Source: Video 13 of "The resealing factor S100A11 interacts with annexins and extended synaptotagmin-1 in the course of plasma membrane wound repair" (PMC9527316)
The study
The authors use a laser to make small wounds in the plasma membrane of single cultured human endothelial cells, film what follows, and test which calcium-responsive proteins take part in the cell's response.

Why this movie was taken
Videos 13 and 14 are a pair comparing primary endothelial cells (HUVEC) given control siRNA with cells given siRNAs against E-Syt1 and E-Syt2, proteins that tether the endoplasmic reticulum to the plasma membrane. The available text does not say which of the two treatments this file shows; by file order it may be the control, but this is unsure. The only channel is FM4-64, a dye that cannot cross an intact membrane and fluoresces strongly when inserted in lipid membranes. It is in the medium and is shown in a 'fire' colour scale (dark purple low, yellow-white high). Single panel, live confocal imaging. The white triangle marks the laser target at the cell edge; wounding is at time 0. The printed clock (min:s) runs from -00:02 to 03:43, about 1.89 s per frame. Scale bar 10 µm.

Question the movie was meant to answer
After a laser wound, where does the dye signal change in the cell, how much, and over what time?

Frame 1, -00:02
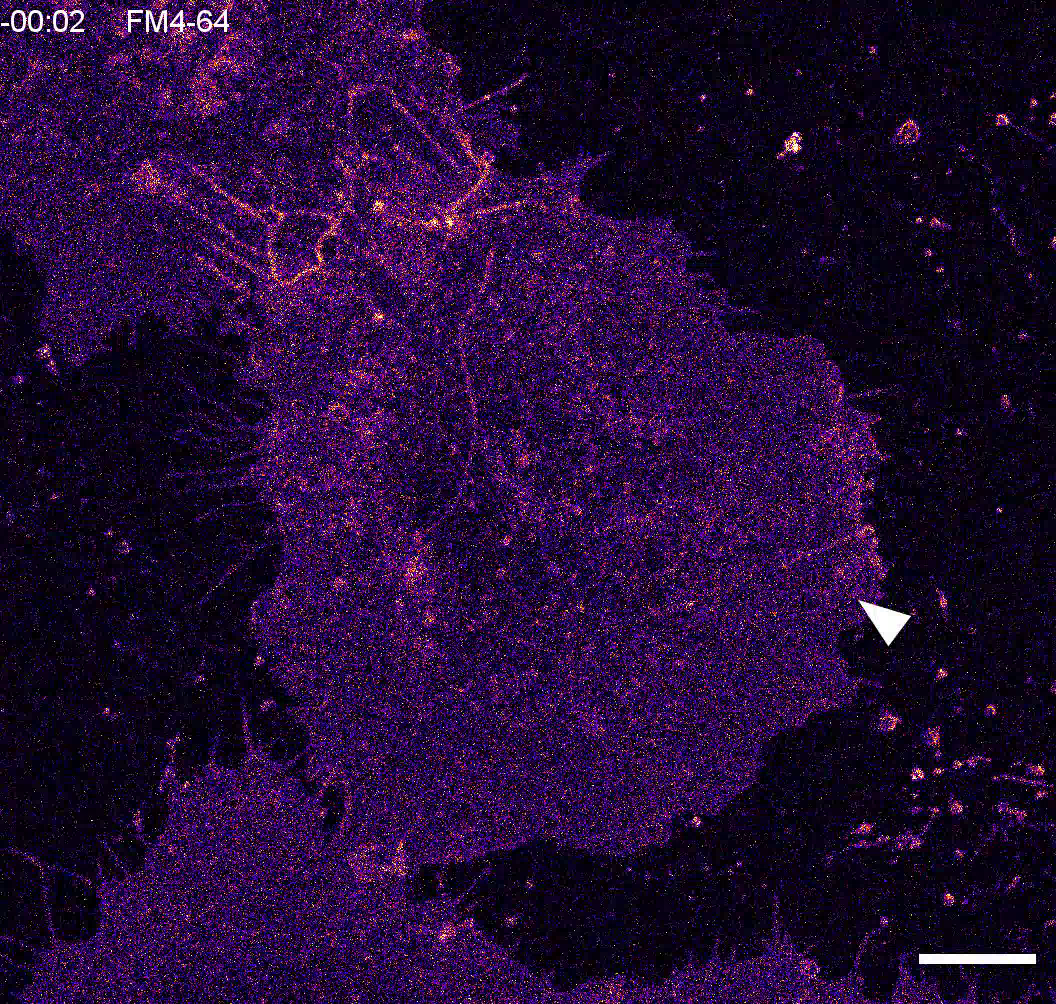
An intact endothelial plasma membrane is keeping FM4-64 on the cell's outer face, so this frame shows the barrier before it is broken. The central HUVEC is spread thin, fringed with fine filopodia or retraction fibres, and it touches neighbours above and below. The dye marks its surface dimly and almost evenly. The brighter lines at the upper contact are probably places where membranes of the two cells overlap or fold, stacking more lipid in one optical section. No ER network or nuclear envelope is lit, as expected if the dye cannot reach internal membranes; the few faint puncta may be endosomes that took up dye, or small surface folds. The target edge, marked by the triangle, looks like the rest of the margin.

The laser will open a hole there. In other cells, calcium then rushes in down a steep gradient and recruits repair proteins and membrane, usually resealing within seconds to a few minutes. E-Syts sit in the ER and bind the plasma membrane through calcium-sensitive C2 domains, so they could plausibly help. Dye entering through the hole should light internal membranes, and its continued rise or plateau will indicate how long the breach stays open, although membrane added at the wound could also brighten.

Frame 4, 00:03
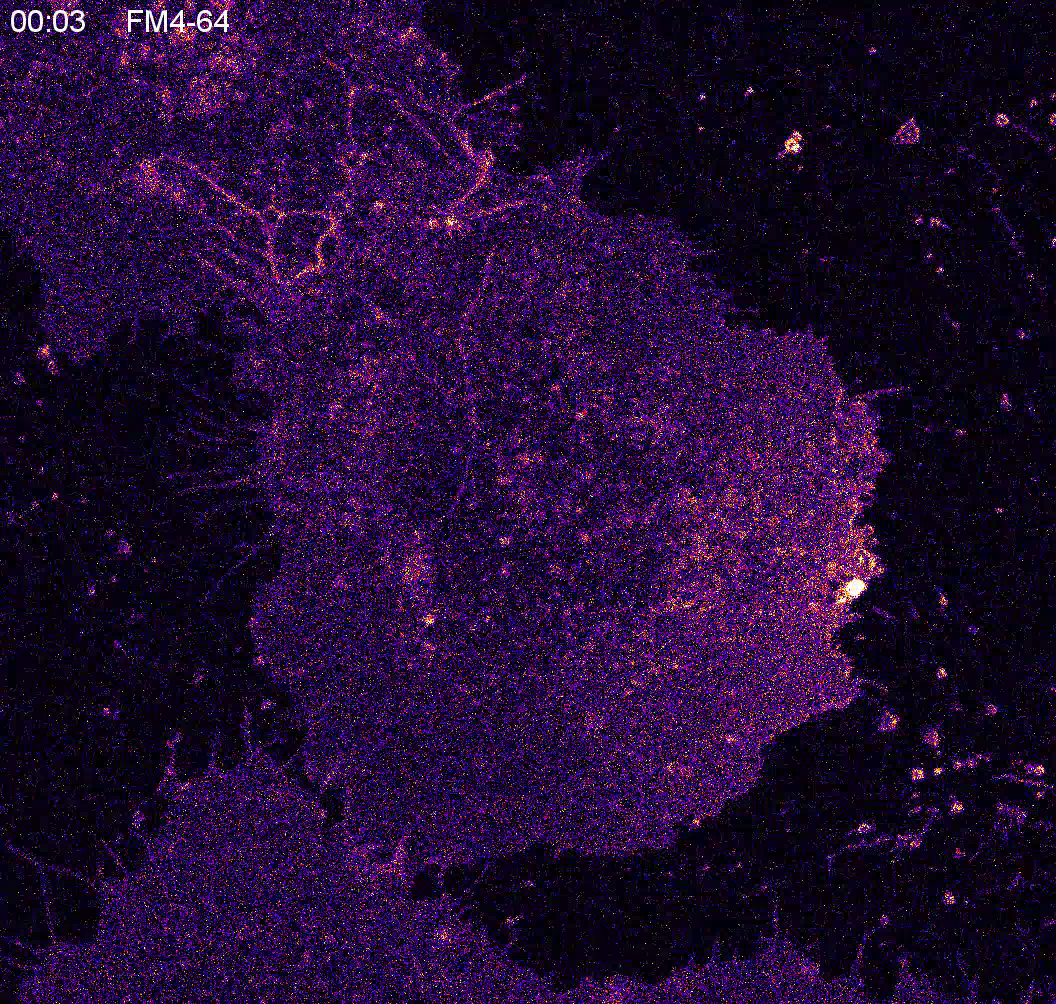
The plasma membrane has now been breached, and FM4-64 is entering the cell from the wound. At 00:00 the margin still looked intact. By 00:01 an intensely labelled spot about 1.5 µm wide sits at the target, probably disrupted and crumpled membrane whose newly exposed lipid binds dye; early vesicle accumulation could add to it, but the display is saturated there.

A weaker, grainy signal already reaches roughly 15 µm inward at 00:01. By 00:03 it has strengthened over that distance and can be followed faintly to a little over 20 µm, while the far side of the cell and its neighbours show no gain. Lateral diffusion within a lipid bilayer would probably cover only a few micrometres in this time, so dye is more likely moving through the cytosol and inserting into ER and other internal membranes. Calcium-triggered lipid scrambling or exocytosis at the surface could also raise FM4-64 binding. The signal is still rising and spreading, so there is no sign yet of resealing, although dye already inside could keep spreading after closure.

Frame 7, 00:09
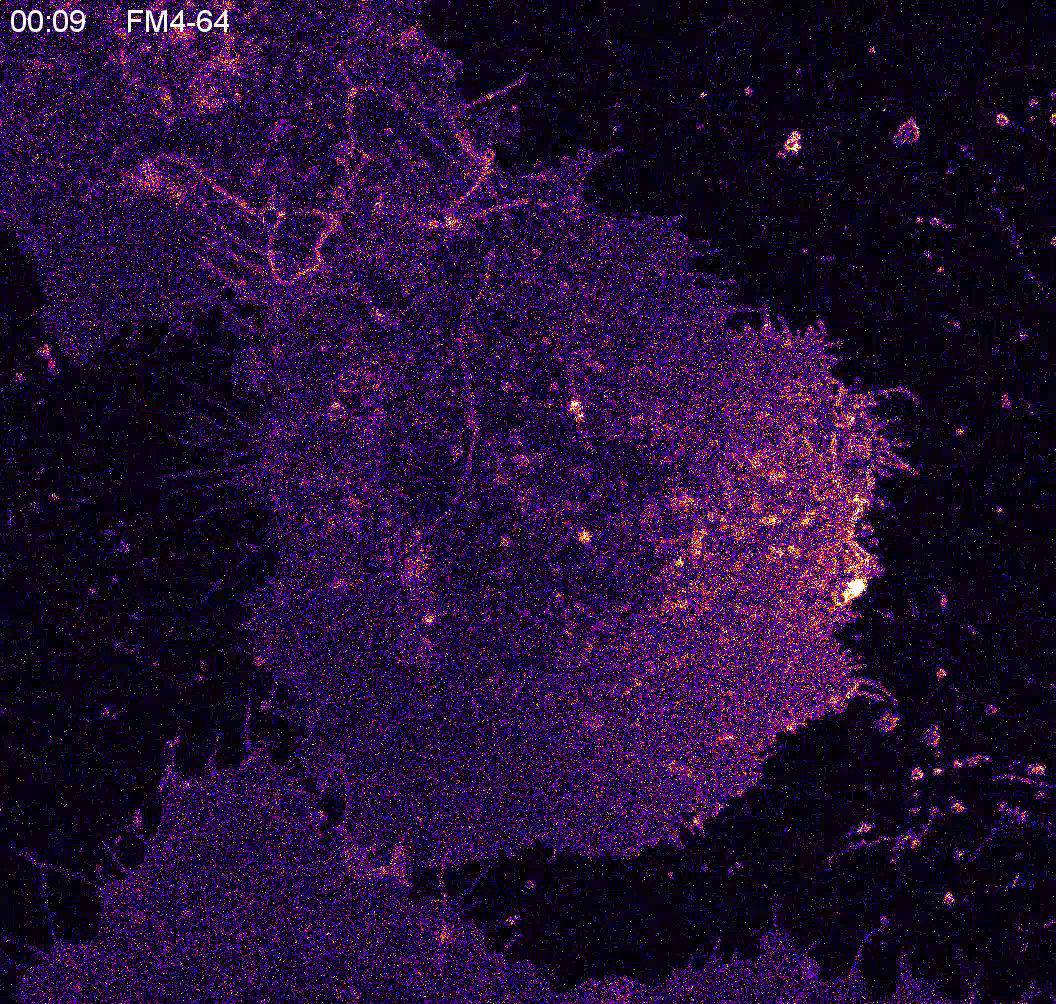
The wounded cell is still gaining FM4-64 signal, mostly by filling the zone already reached: the wound-side cytoplasm brightens steadily through 00:09, its half-strength limit stays near 16 µm, and a faint skirt creeps toward 25–30 µm. The far side has not gained. Internal membranes probably capture dye as it enters, slowing its advance. The haze is resolving into short patches, which could be ER, mitochondria or endosomes; this dye alone cannot tell them apart.

A few compact puncta switch on abruptly between 00:03 and 00:05, 23–29 µm from the wound and out ahead of the bright haze. Calcium may have fused endosomes, lysosomes or Weibel-Palade bodies with the surface, opening them to dye in the medium; Weibel-Palade body exocytosis in endothelial cells is calcium-dependent (PMC7442956). Early dye capture by an organelle, or its movement into focus, could look the same.

A bright line now follows the margin beside the wound, and thin fibres appear there with tips 2–3 µm outside the pre-wound edge. That favours growing filopodia over retraction fibres. One tip advances at nearly 1 µm/s, fast for actin polymerization, so fibres swinging into focus may contribute. With signal still rising, closure is not evident.

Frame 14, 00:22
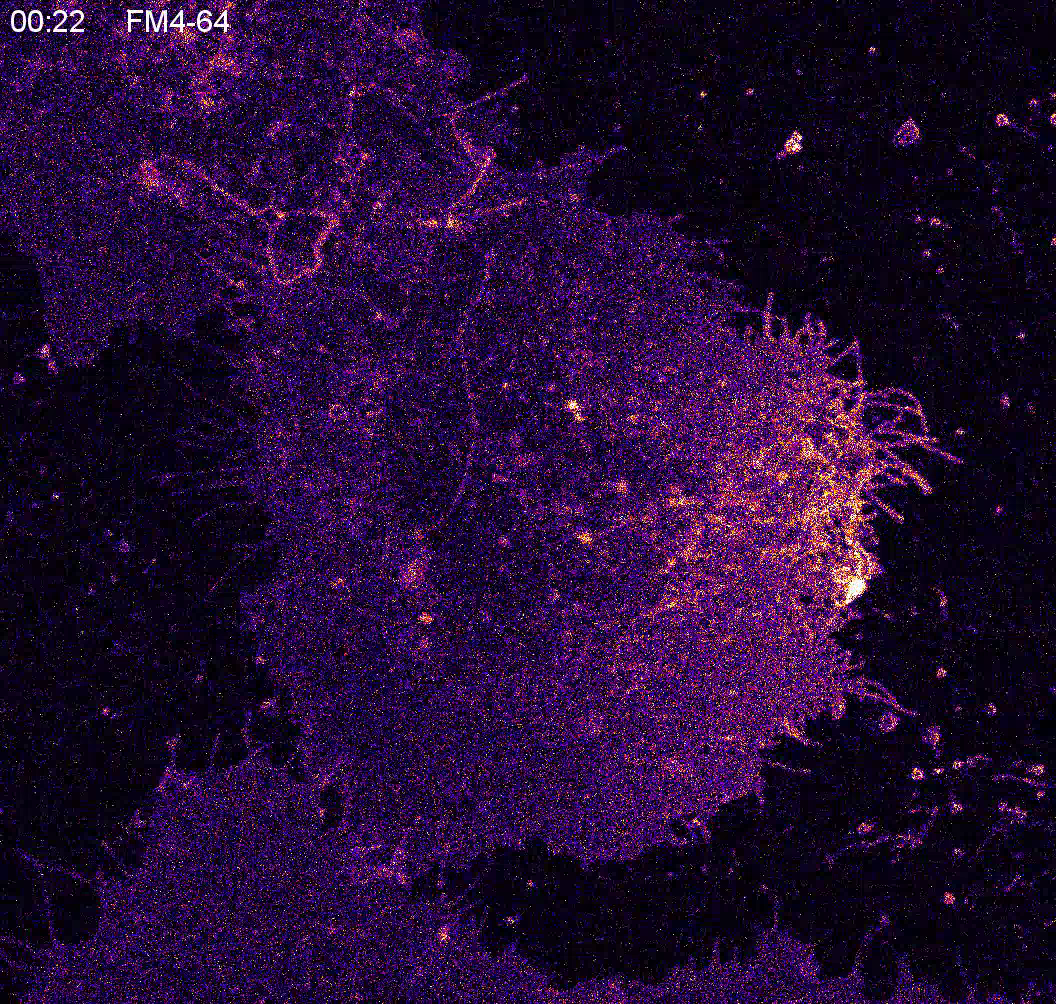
The wounded cell is now remodelling its margin, sending thin protrusions out from the edge beside and up from the wound. Their tips move about 2–5 µm beyond their 00:09 positions while the cell body's edge stays nearly fixed, and the area they cover roughly doubles, which strengthens the reading of filopodial growth. The 0.2–0.3 µm/s now typical of the tips is plausible for actin polymerization, perhaps triggered by calcium. A role in repair is not shown.

FM4-64 is strongest just behind this margin, where a bright mesh with small, dark, rounded gaps appears from about 00:17. The mesh could be folded plasma membrane or labelled internal membrane, and the gaps swollen vacuoles or spaces between folds. Dye entry is slowing: the cytoplasm within 15 µm of the wound peaks at about 00:11–00:17, while the zone 15–25 µm inward goes on brightening modestly. Partial resealing would do this, with dye already inside moving deeper, but so would filling of the membranes nearest the breach. The saturated wound spot keeps its size, so closure remains unproven.

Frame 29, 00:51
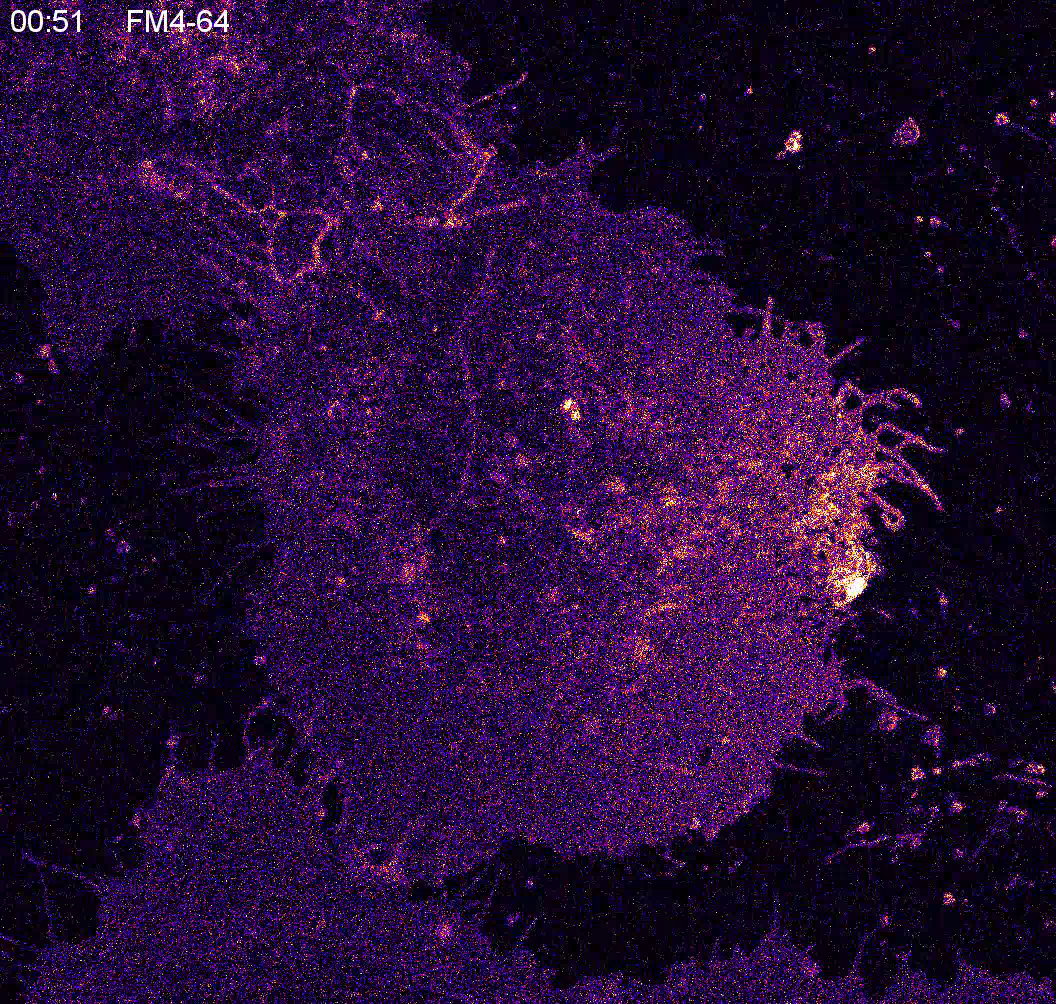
The wounded cell has largely stopped gaining FM4-64, which makes resealing more likely than it was at 00:22. Its total signal rises only slightly in this half-minute, after climbing by roughly two-thirds since wounding once the neighbours' early dimming is allowed for. In other cells, the end of summed FM-dye accumulation is taken to mark repair (PMC4942495).

Dye already inside is redistributing. The cytoplasm within about 15 µm of the wound slips from its peak and looks patchier, while the zone 20–40 µm inward brightens and the far side begins to gain. Neighbours hold steady, arguing against bleaching or focus as the cause. FM dyes move in and out of bilayers, so exchange through the cytosol or diffusion along connected ER or plasma membrane could carry them. The wound spot's saturated area grows by about 40%, so slow entry or local membrane addition there is not excluded.

Filopodial outgrowth peaks near 00:30 and ends. Several protrusions bend or pull back by a micrometre or two, and one curls into a small loop from about 00:32. Falling calcium might slow actin assembly, though calcium is not measured here. Small dark rounded gaps are clearer in the peripheral cytoplasm, so swollen vacuoles become more plausible, although thin or detached regions remain possible.

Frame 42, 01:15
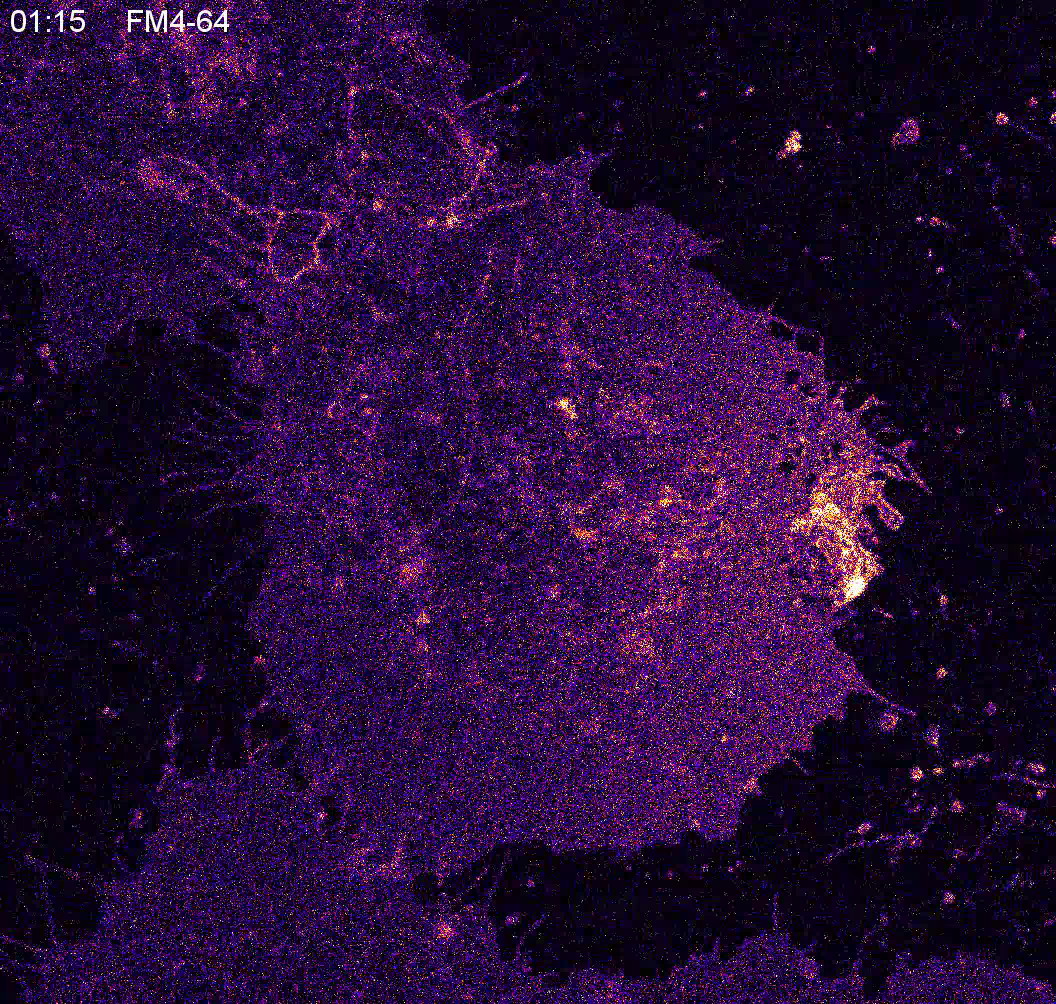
The wounded cell goes on spreading the FM4-64 it has already taken up while its total signal barely rises, which favours resealing without proving it. The deep cytoplasm and the far side, 25–50 µm from the wound, brighten steadily as the zone within 15 µm dims slightly; neighbours do not gain. Dye exchanging between internal membranes, or diffusing along connected ones, would level out in this way.

Beside the breach, the loose mesh becomes a denser patch from about 01:02, and by 01:15 curved strands wrap a darker centre just inward of the wound spot. Folded plasma membrane drawn together by the actin cortex, or clustered vesicles and ER, could look like this; slow leakage into a small area is also possible.

The filopodia are withdrawing, many by 2–3 µm, and the area they cover falls by more than half. Some of the spaces between their bases fill in, perhaps with lamella. Near the upper margin a thin strand closes off a gap as dark as the medium. This weakens my earlier leaning toward swollen vacuoles: some gaps are probably cell-free spaces trapped between protrusions, though the inner ones remain unresolved.

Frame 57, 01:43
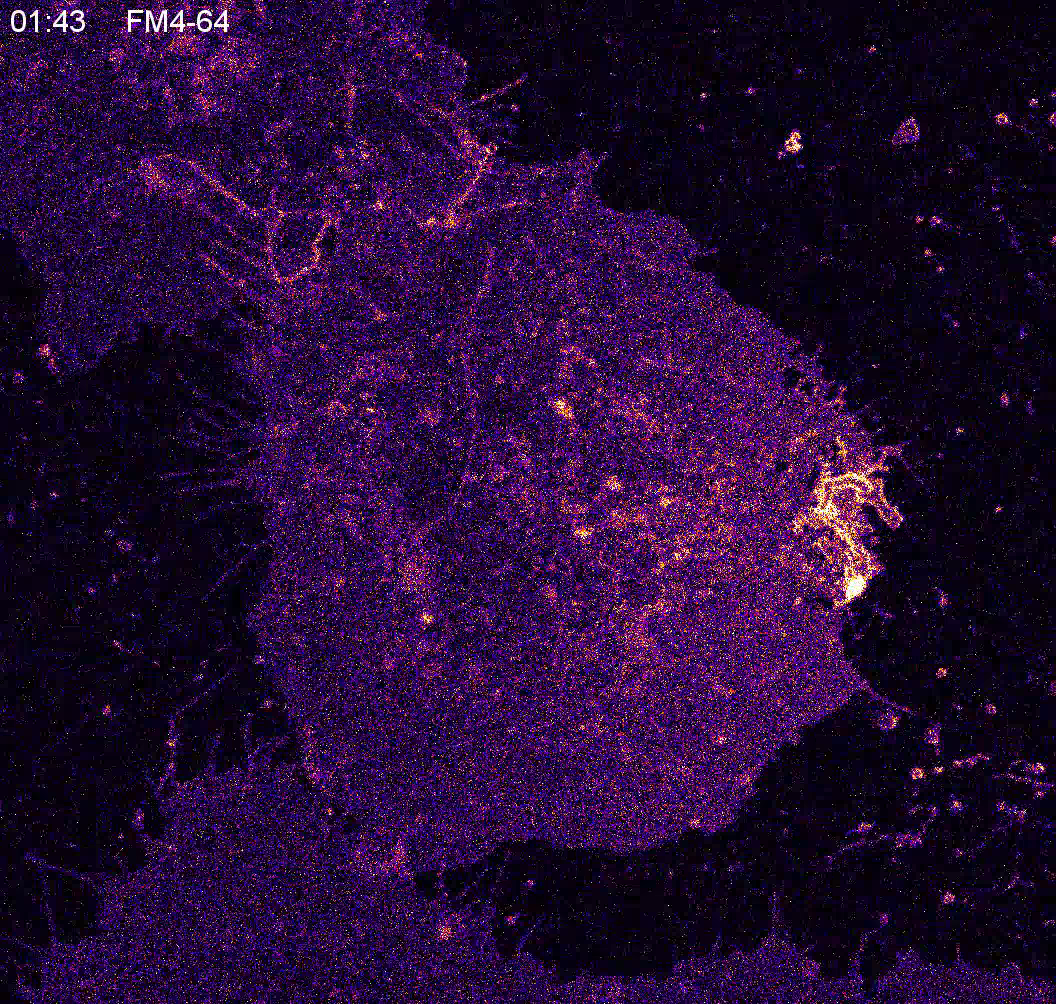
The wounded cell sharpens the labelled membrane beside the breach into a few thick, branching ridges. The patch keeps its area of nearly 40 µm² while its brightest strands gain slightly and the surrounding haze fades, so this is reorganization within a fixed footprint. By 01:43 strands run from the wound spot to the looped protrusion at the margin. Because they appear continuous with that surface protrusion, folded plasma membrane now fits better than clustered vesicles or ER, though fused vesicles or labelled tubules could contribute. Cortical contraction might fold it, but this is a guess: laser-wounded HeLa cells polymerize actin without recruiting extra myosin II (PMC6636100).

FM4-64 goes on moving inward. The zone within 15 µm of the wound dims a little and the cytoplasm 25–50 µm away gains again, while the cell's total holds flat. Redistribution of dye already inside therefore fits better than renewed free entry, although a small leak under the saturated wound spot remains possible.

The neighbouring filopodia lose half their remaining area, and the thin strand that bridged the upper gap is gone. Several inner gaps shrink or become harder to see, perhaps as lamella fills them.

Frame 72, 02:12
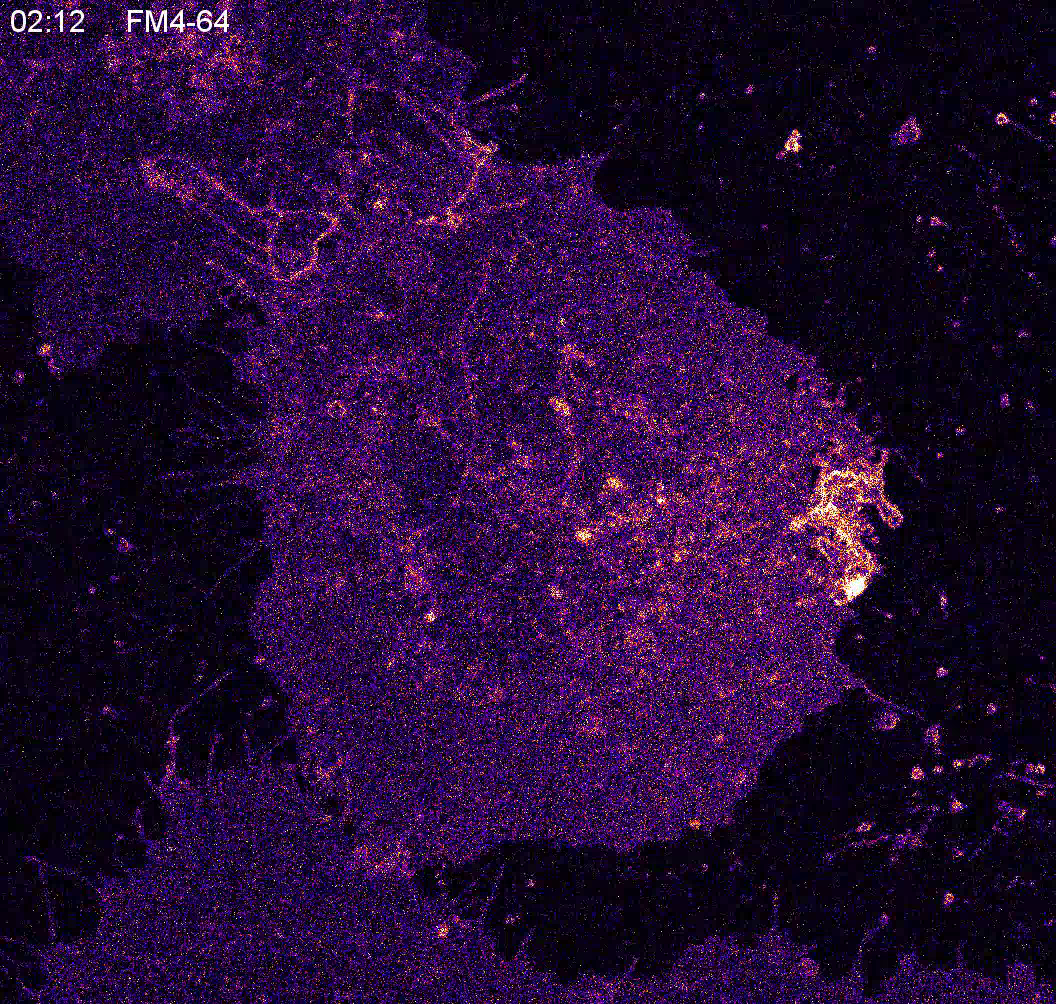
The wounded cell is holding its total FM4-64 steady while the membrane beside the breach keeps its place. From 01:43 to 02:12 the patch stays about 12 by 8 µm and its ridges shift and partly merge into a more continuous mass without clear overall shrinkage, so this looks like settling or fusion of folds more than active gathering. The looped protrusion stays in place.

The wound-side haze dims slightly, and the slow gain across the deep and far cytoplasm is tailing off. Dye already inside therefore seems to be approaching an even spread, which with a flat total strengthens the case for resealing; the saturated wound spot could still hide a small leak. The brightest deep punctum loses about a quarter of its brightness while others hold, perhaps because an organelle drifts out of focus. A faint curved line deep in the cell was already present before wounding, so it is probably a surface fold; another becomes clearer beside that punctum and could be a fold or labelled internal membrane.

Most small gaps near the margin shrink or vanish as the edge smooths, though one persists, consistent with lamella filling spaces between shortening protrusions.

